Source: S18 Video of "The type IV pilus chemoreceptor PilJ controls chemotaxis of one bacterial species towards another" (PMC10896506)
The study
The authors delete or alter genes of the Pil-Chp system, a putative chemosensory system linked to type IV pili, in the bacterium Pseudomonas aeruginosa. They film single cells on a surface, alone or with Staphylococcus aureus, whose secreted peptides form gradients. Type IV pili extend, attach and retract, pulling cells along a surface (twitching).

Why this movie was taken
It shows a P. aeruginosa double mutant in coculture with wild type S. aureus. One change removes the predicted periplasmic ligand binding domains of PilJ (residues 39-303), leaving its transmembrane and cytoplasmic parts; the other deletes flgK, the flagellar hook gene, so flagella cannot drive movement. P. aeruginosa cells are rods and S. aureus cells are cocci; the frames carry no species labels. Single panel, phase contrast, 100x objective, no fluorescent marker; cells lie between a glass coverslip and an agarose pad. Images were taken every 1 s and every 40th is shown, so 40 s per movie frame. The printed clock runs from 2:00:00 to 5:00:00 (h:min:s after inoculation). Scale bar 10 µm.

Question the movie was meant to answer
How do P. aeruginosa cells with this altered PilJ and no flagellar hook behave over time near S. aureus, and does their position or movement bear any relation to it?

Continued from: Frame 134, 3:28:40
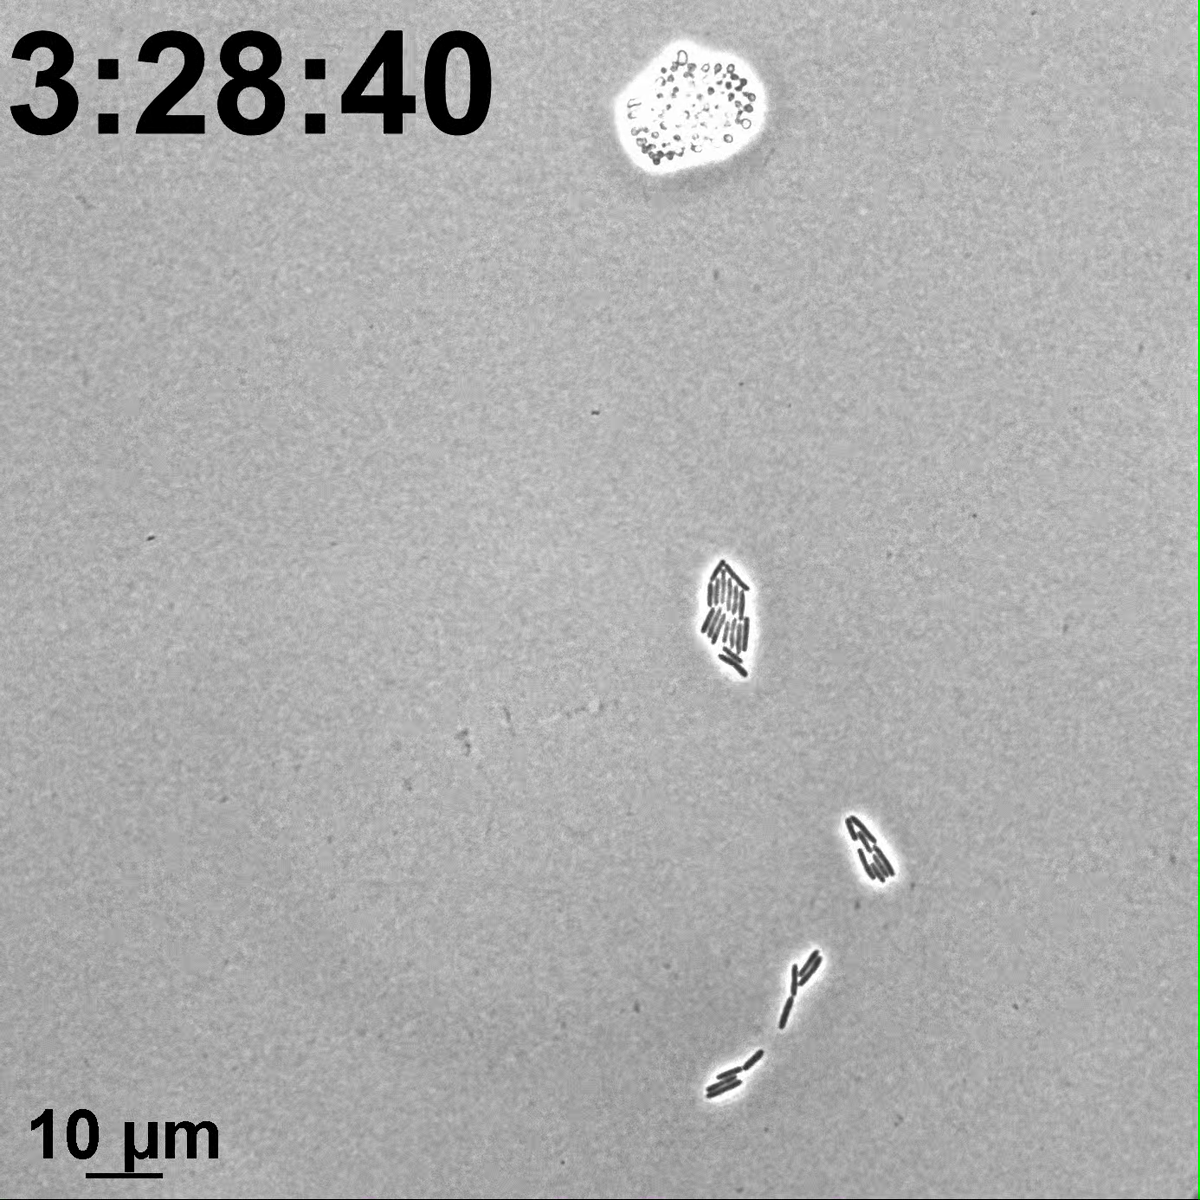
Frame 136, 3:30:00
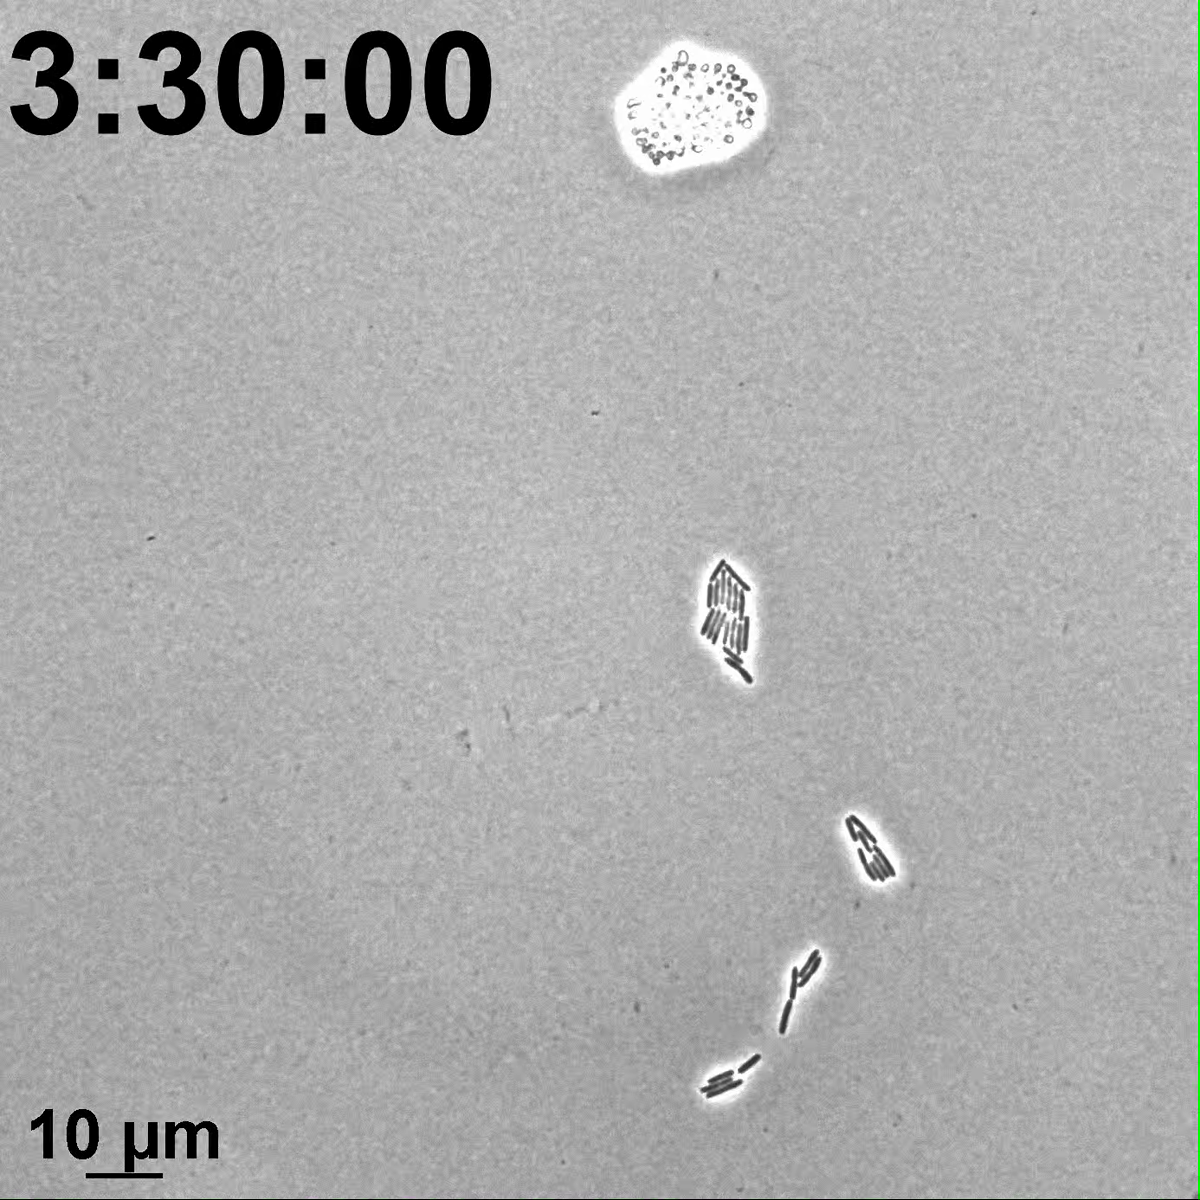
The *P. aeruginosa* mutant keeps making small slides, but no raft or single rod departs in these 80 seconds. In the parent group, the outermost pair slips outward along its long axis by about 1 µm, mostly by 3:29:20, while the tiers behind it stay put. Growth would add only about a tenth of a micrometre per cell in that time, so a pilus pull or a sudden release of contact stress is more likely. The earlier rafts also peeled off from this end, but this pair is still attached.

The leading half of the split raft creeps a little under 1 µm, and the end rod of its rear half slips about half a micrometre. The second raft barely moves. The leading half's creep runs largely across the line to *S. aureus* and changes its distance to the cocci very little. It therefore fits movement along the rods' own axes better than steady repulsion. The cocci do not visibly change.

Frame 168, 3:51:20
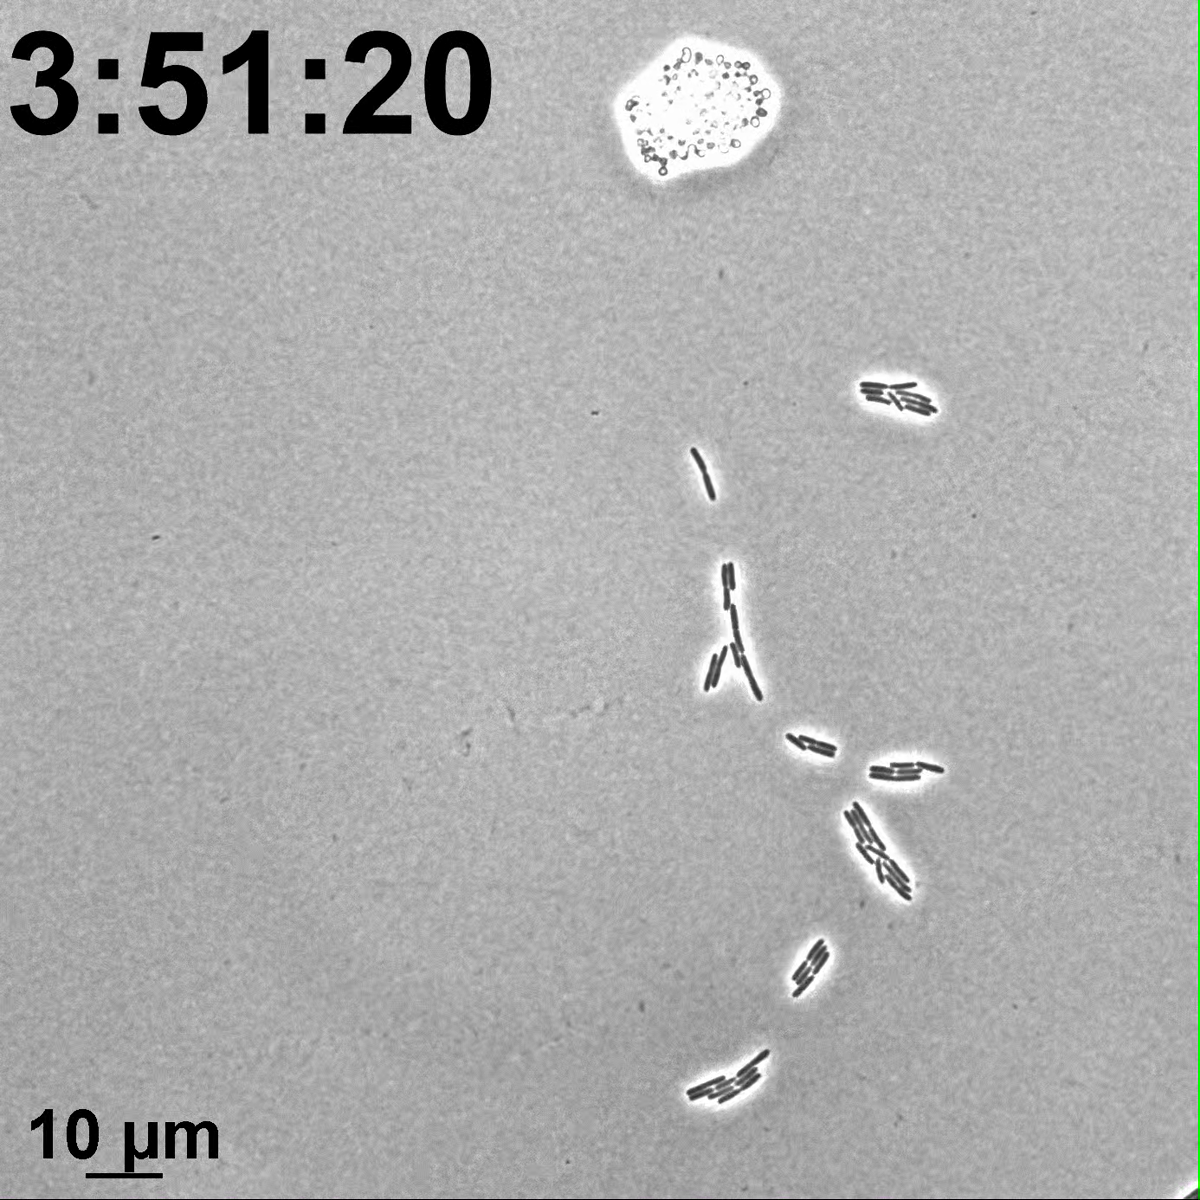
The *P. aeruginosa* mutant now breaks up its parent group and, for the first time, moves toward *S. aureus*, ending the run of purely outward departures. A lead rod pokes out of the block by 3:32:00. The front of the block then surges forward, and by 3:33:20 a raft has torn free, having advanced many micrometres in 80 seconds, far too fast for growth. By 3:34:40 its front is about 13 µm closer to the cocci than the block had been, and one rod is being left behind. The raft then turns and pauses until 3:39:20. From there it travels nearly 20 µm sideways, largely keeping its distance, and halts by 3:44:00 about 33 µm short of the cluster. The lone rod stays put, elongates and develops a mid-cell notch, probably a division site.

Another raft leaves the opposite end by 3:44:00 and splits by 3:51:20. With rafts leaving both ends, open surface and cell alignment explain the directions better than consistent repulsion. The inward surge ended within minutes and the second run went sideways, which gives little support for sustained attraction, although one raft cannot exclude a weak bias.

The older rafts mainly grow and restagger. *S. aureus* enlarges, presumably increasing its peptide output, without drawing the rods in.

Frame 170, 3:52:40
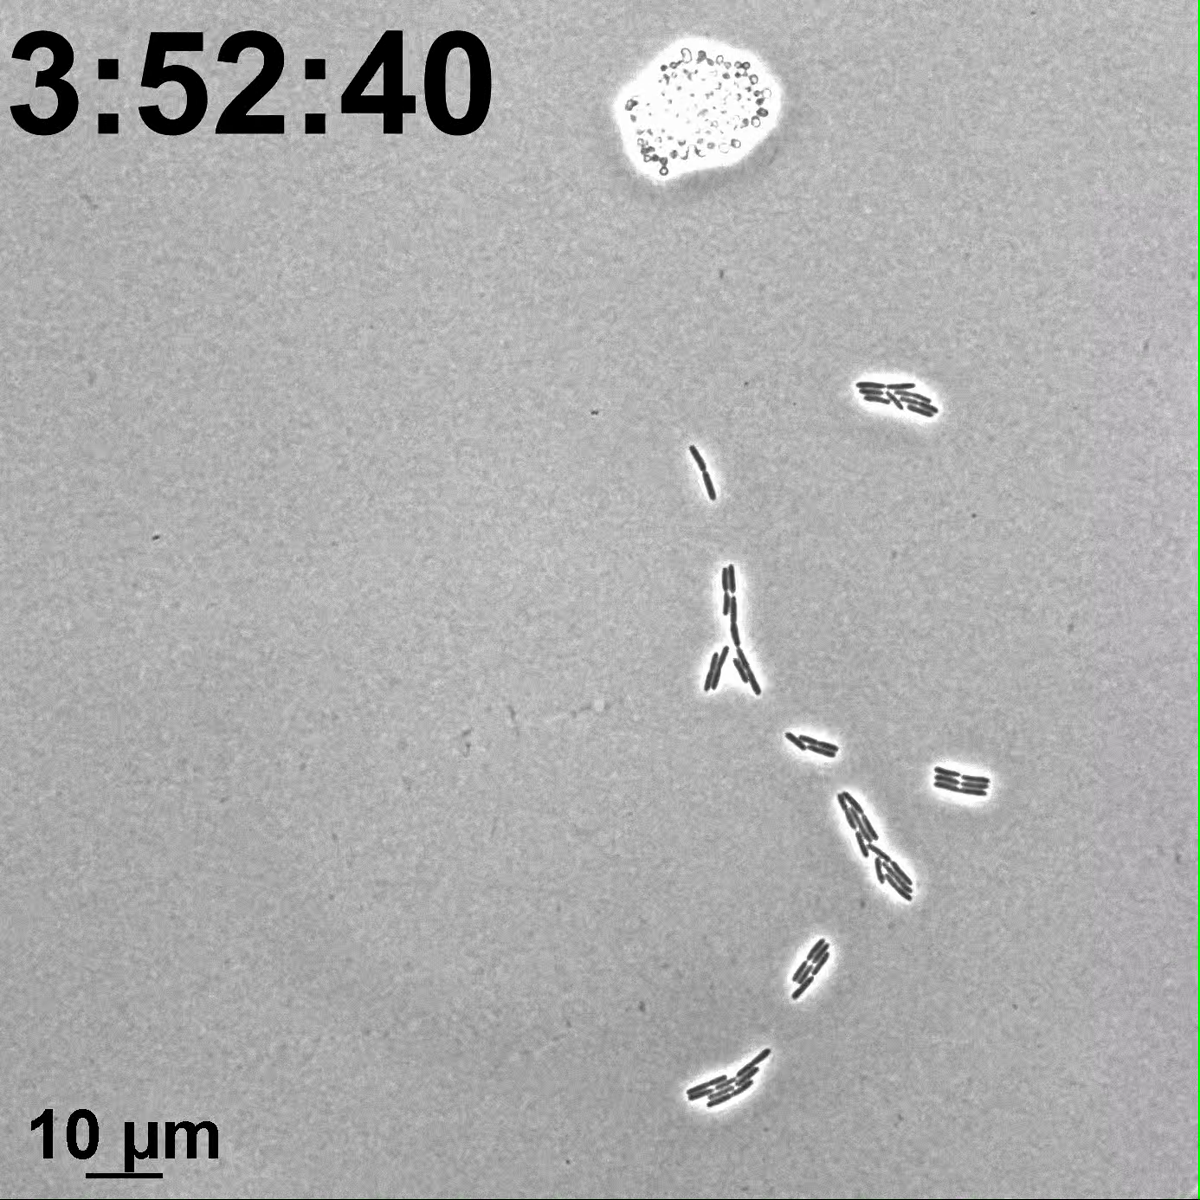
One half of the recently split *P. aeruginosa* raft makes a fast run of about 7 µm in 80 seconds, slightly more than half of it by 3:52:00. Its protruding front rod is drawn back into line as the others catch up, so about six rods travel as a compact, near-parallel block. Its sister half stays put, which again points to pilus retraction rather than flow. The run is largely sideways relative to *S. aureus*, adding only about 4 µm to its distance, and follows the rods' long axes.

In the older raft just beyond, the rods at the end nearer the cocci slide 1.5-2 µm toward them while the far end holds, opening the raft's middle. The remaining parent rods also slip inward by about 1 µm as their chain overlaps more.

Neighbouring groups thus move in different directions at once. Pilus pulling along cell axes, without strong shared steering, explains this best. The raft closest to *S. aureus* barely shifts, and the cocci are unchanged.

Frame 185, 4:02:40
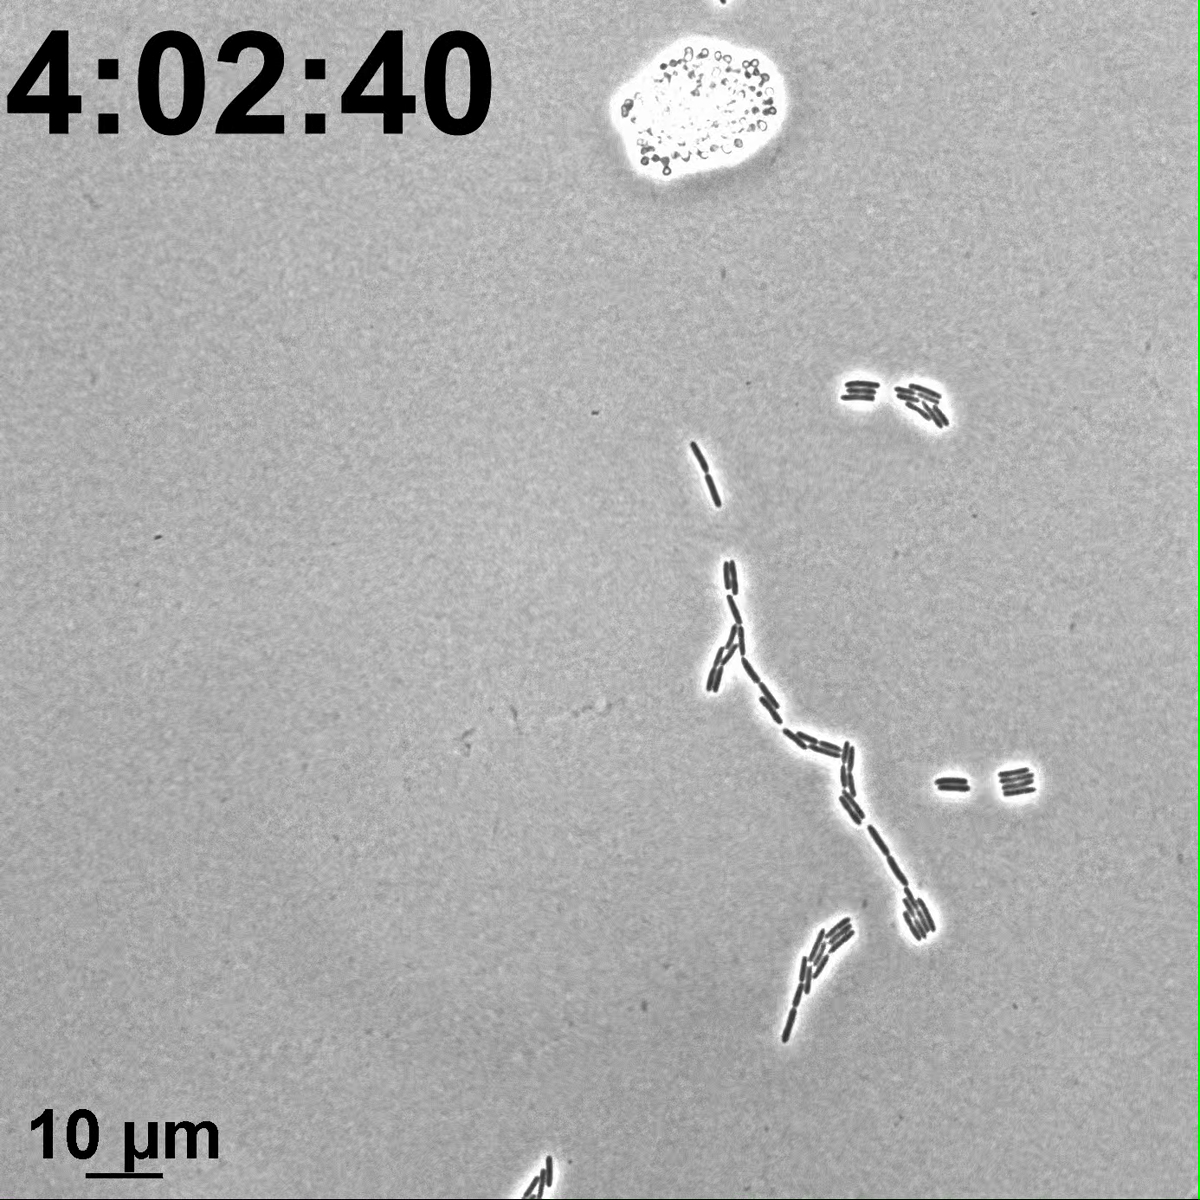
The *P. aeruginosa* mutant now scatters and rejoins in several directions at once. The most distant raft splits by 3:54:40: its front half runs about 25 µm outward, mostly by 3:57:20, then nearly stops. Its rear half waits until about 4:00:00, when rods of the neighbouring raft slide a few micrometres outward toward it. By 4:00:40 the two are linked in a chain, and by 4:01:20 the rear half has been brought about 10 µm toward *S. aureus*, into that raft. Because the neighbours reached out first, this inward move was probably a pull between sisters rather than a turn toward the cocci. In the raft beside the parent group, the inner rods slide inward and meet the small raft there while the outer end goes outward, drawing the middle into a chain. Opposed pilus pulls, probably including some that grip sister cells, would explain both stretching and reunion.

The raft that recently ran sideways also parts, its front rods gaining about 5 µm sideways. The raft nearest *S. aureus* separates only slightly, and the lone rod has become two end-to-end daughters.

Inward moves thus occur, but they end at sisters far from the slowly growing cocci. This fits back-and-forth twitching better than attraction or repulsion. A small body, perhaps a cell, reaches the field's edge just beyond the cocci; its origin is unseen.

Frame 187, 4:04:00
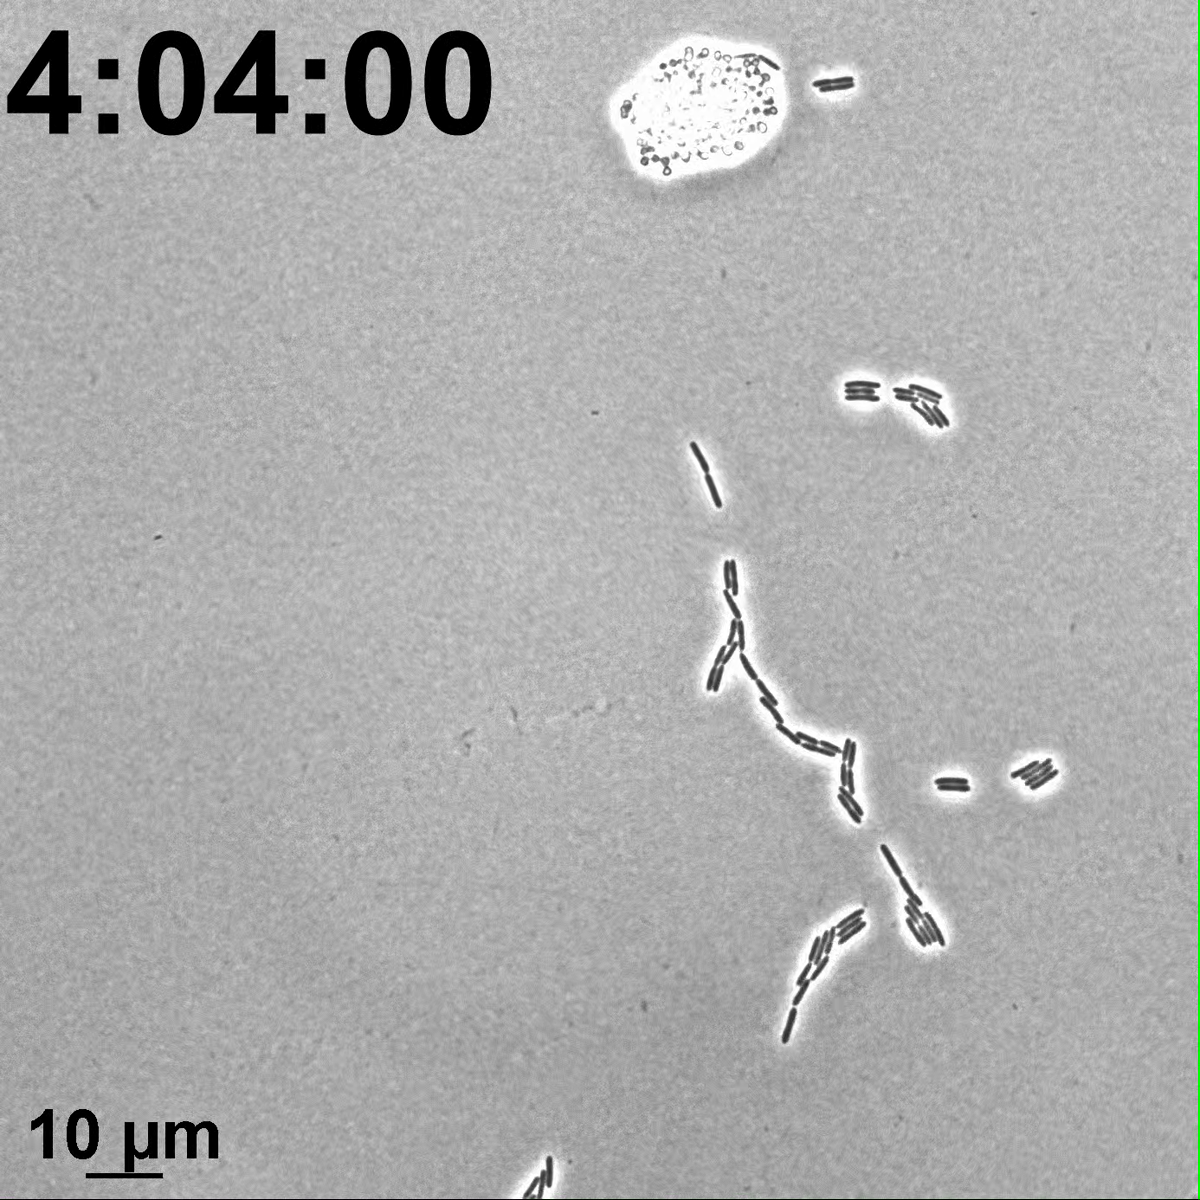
*P. aeruginosa* rods now reach the *S. aureus* cluster, but they come from outside the field, not from the tracked group. The small body seen at the edge was probably the tip of these rods. By 4:03:20, about three or four lie against or over the cluster's margin. Forty seconds later a side-by-side pair has moved on about 8 µm, leaving a gap of 3-4 µm, while at least one rod stays on the margin. Pilus retraction probably drives this fast movement. Contact is clearly possible, but the unseen approach could be attraction or chance, and the pair's quick departure shows that contact does not hold every cell. The cocci show no visible damage.

Elsewhere, the outer end of the long chain breaks away, its trailing rods drawn outward about 3 µm to leave a gap. The front half of the sideways raft fans out and gains 2-3 µm more. The tracked rods nearest *S. aureus* barely move, so these simultaneous behaviours show no shared steering toward it.

